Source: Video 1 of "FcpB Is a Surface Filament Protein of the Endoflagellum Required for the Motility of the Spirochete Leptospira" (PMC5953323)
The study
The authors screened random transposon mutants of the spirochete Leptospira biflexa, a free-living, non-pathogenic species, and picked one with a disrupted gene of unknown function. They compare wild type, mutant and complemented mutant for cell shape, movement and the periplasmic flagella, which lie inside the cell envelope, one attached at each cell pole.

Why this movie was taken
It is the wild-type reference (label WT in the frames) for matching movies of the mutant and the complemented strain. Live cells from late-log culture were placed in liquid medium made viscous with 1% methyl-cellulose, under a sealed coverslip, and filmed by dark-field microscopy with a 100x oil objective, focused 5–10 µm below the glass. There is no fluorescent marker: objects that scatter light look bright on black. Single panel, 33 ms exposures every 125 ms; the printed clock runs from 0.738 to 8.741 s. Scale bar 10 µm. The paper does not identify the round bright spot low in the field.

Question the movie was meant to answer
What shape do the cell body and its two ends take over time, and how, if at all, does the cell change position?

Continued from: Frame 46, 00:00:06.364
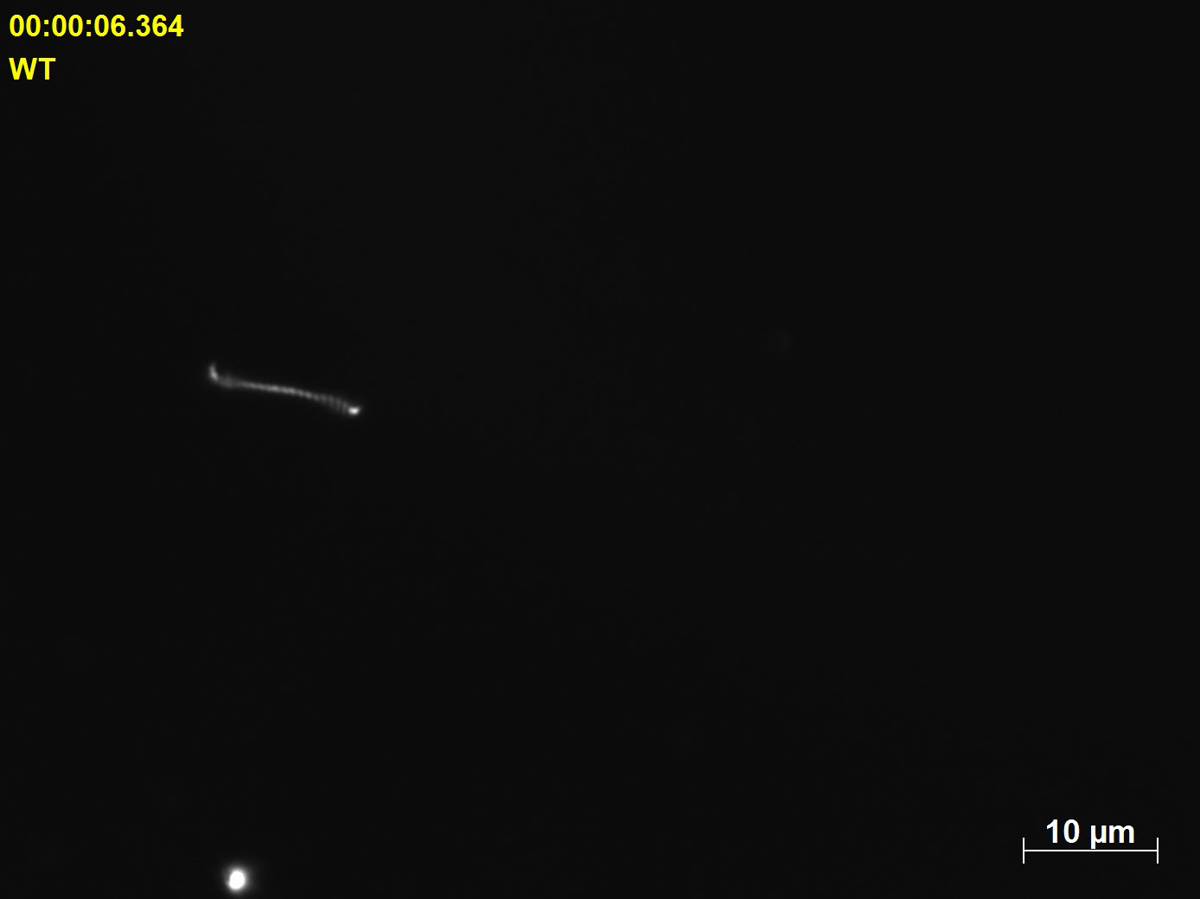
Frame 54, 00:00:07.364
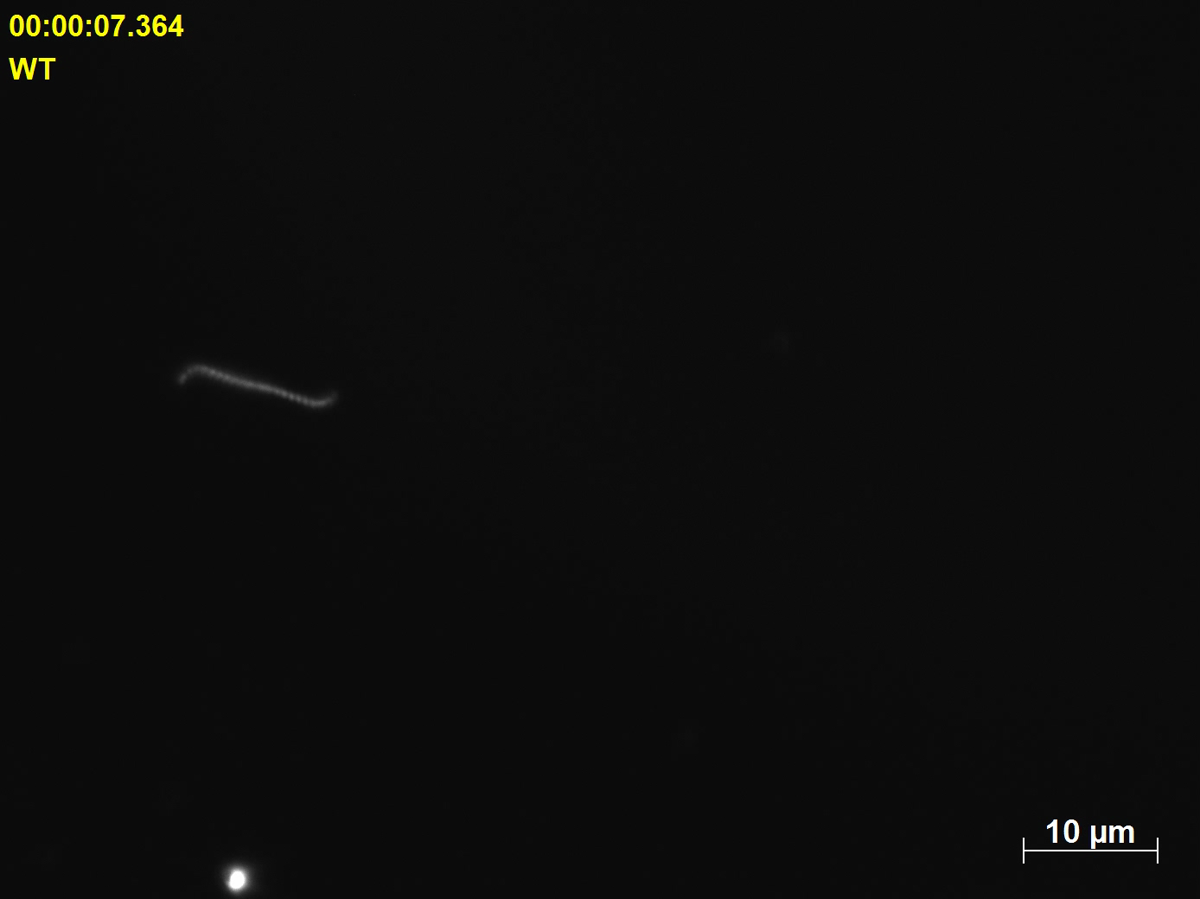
The wild-type cell makes a short run in its previous direction, then stalls again. At 6.489 both ends are sharp hooks on the same side of the axis, at 6.614 both lie on the other side, and the beads are crisp, with no travel yet. The poles are now turned alike, whereas in the earlier still S they faced opposite ways, so their relation has changed as separate motors would allow.

The centre then advances about 1.5 µm by 6.864, reaching roughly 9 µm/s in the last step, while the leading pole flares and the midsection blurs. This again fits a spiral leading end with a rolling cylinder. The trailing end changes from a short hook to a doubled, flared outline, probably a hook swept through much of a turn.

From 6.864 the centre moves less than about 0.5 µm in 0.5 s. Both ends are still smeared at 6.989, so rotation alone does not guarantee propulsion. By 7.239 the ends bend toward the same side; by 7.364 the trailing hook has switched sides while the leading one has not. A return to opposed hook thrusts probably explains the stall, although motor direction remains unseen.

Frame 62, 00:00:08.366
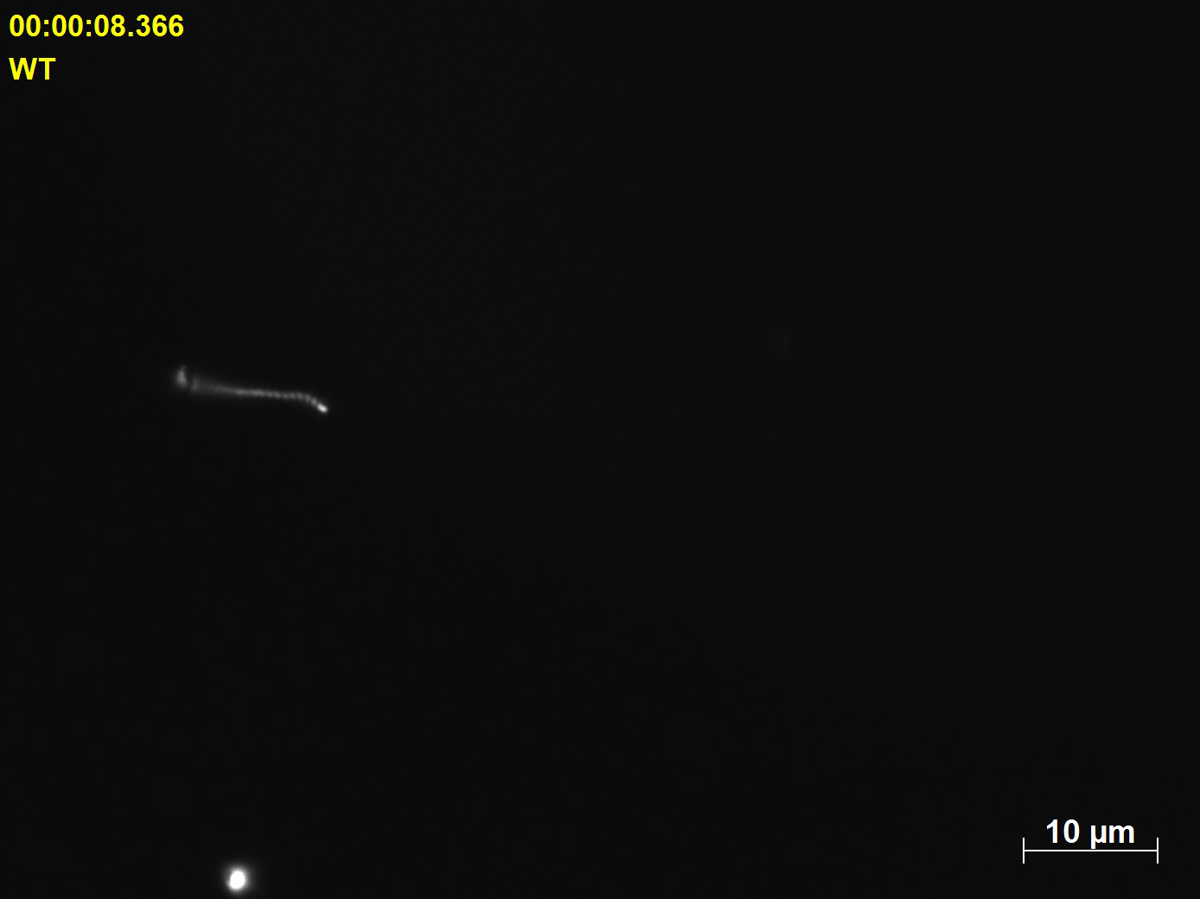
The wild-type cell stays stalled for the whole second: its centre shifts only about 0.5–0.7 µm, although its poles are still active. The trailing hook stays sharp and keeps changing sides. It crosses over at 7.614, is back by 7.739, holds that side through 8.116, and is across again by 8.241, so it gyrates intermittently rather than steadily.

The leading end looks different. It is a short hook until 7.489, then a bright tip set off from a broad, smeared stretch from 7.614 to 8.116, a broad hook at 8.241, and a tip with a transverse bar at 8.366. The whole leading half has become wider and dimmer than in earlier runs while the trailing half keeps crisp beads, so that end has probably tilted out of the focal plane. Its smear is therefore weak evidence for a flare: it may be a gyrating hook seen out of focus. The side changes still show that this pole moves.

The crisp trailing beads say the cylinder is rolling slowly, as in earlier stalls. The midsection bows gently and its axis swings only about 4°, so the active ends are bending and tilting the cell rather than advancing it.

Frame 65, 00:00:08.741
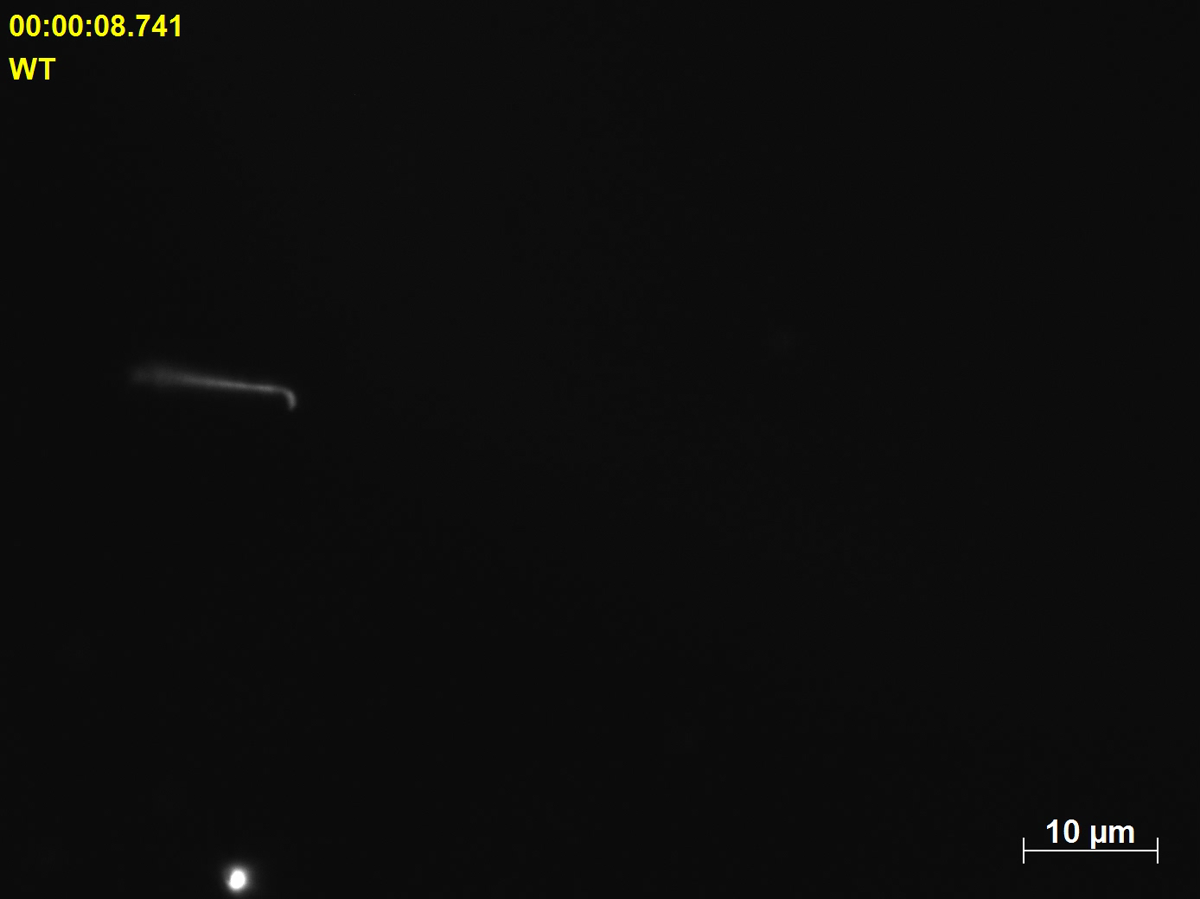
The wild-type cell ends its stall and swims off with the same end leading. It barely moves until 8.491, then its centre advances about 2.7 µm by 8.741, at about 9 and then 12–13 µm/s, while the round spot stays put.

The change reaches beyond the poles. At 8.491 the beads are still visible in the trailing half and the leading tip is a separate spot ahead of its smear. By 8.616 the leading end has become one diffuse envelope and the trailing half, which is still in focus, has lost its beads too, as expected if the cylinder now rolls quickly. The leading half remains wide and dim, so its envelope probably mixes sweep with defocus. Loss of beading in the in-focus part of the body therefore marks propulsion better than flaring does. The trailing end appears forked at 8.616, then as a sharp hook on the opposite side at 8.741, fitting a gyrating hook.

The leading motor probably restored the spiral–hook state, though its direction remains unseen. Across the movie, this cell alternates runs and stalls without reversing its travel.

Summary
This wild-type Leptospira moves by rotating flagella enclosed within its envelope. From other work, each polar motor turns a stiff flagellum that bends its cell end into a hook or spiral and makes it gyrate, while the helical cylinder counter-rotates and screws through the medium (PMC7225975, PMC8837006). Here the cell first turned its bent ends without travel (clock 0.738–1.614 s). It then swam in repeated runs, about 1.61–2.4, 2.8–3.24, 3.74–5.36 (with a brief falter near 5.0), 6.61–6.86 and 8.49–8.74 s, typically at 8–10 µm/s with peaks near 13 µm/s. Between runs it stalled, for about 0.4 to 1.6 s. It never reversed, apart from a possible slip of about 0.4 µm near 3.4 s, and its centre ended about 27 µm from its start, averaging about 3.4 µm/s. Runs usually paired a flared leading end and blurred midsection with a hooked trailing end; stalls often showed two hooks and crisp beads. Leading-motor switching or pausing probably explains this alternation, but no motor or flagellum was visible.

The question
The movie answers this partly. Body shape is clear: a thin cylinder about 11 µm long, tightly coiled with a pitch near 0.6 µm, nearly straight between bent ends, sometimes bowing or tilting. Both ends can be short hooks (3.614, 5.739–5.989, 6.489). While swimming, the trailing end keeps a hook that changes sides, and the leading end usually flares (3.114, 4.489). Change of position is also clear: net travel in one direction along the body axis, in runs and stalls, while the round spot stays fixed. The spiral is inferred, because 33 ms exposures blur fast ends, a trailing hook can flare too (4.614), and from about 7.4 s the leading half is probably out of focus. Rotation rate, handedness and motor direction are unresolved, and this is one cell.

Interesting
1. Stopping and starting accompanied changes mainly at the leading pole, while the trailing end stayed a hook and polarity never reversed. Other work finds that viscous media make Leptospira switch modes and reverse more often (PMC8837006), so stalls without reversal may mean that one motor switches more readily than the other. Confidence is moderate in the pattern, low in the cause. High-speed imaging of many cells, scoring each pole, would test it.

2. Both ends and the body beading became nearly still together (5.739–5.989). The motors may have paused together through a shared signal or loss of drive, or opposing torques may have balanced. Signalling between the two ends has been suggested from other experiments (PMC7434897). The stillness is fairly certain, its cause is not. Tracking both poles at about 1,000 frames per second, with and without chemotaxis genes or an ionophore, could separate these.

3. Blurring of the body beads followed swimming speed (rank correlation about −0.65 between bead contrast and speed), while the width of the leading flare followed it only weakly (about 0.3). Body rolling may therefore be tied to thrust more closely than the visible sweep of the end. Confidence is low to moderate, because the exposures cannot give a roll rate and forward motion also blurs the beads. Roll rate and speed could be measured together by high-speed imaging that resolves the helix, across methyl-cellulose concentrations.

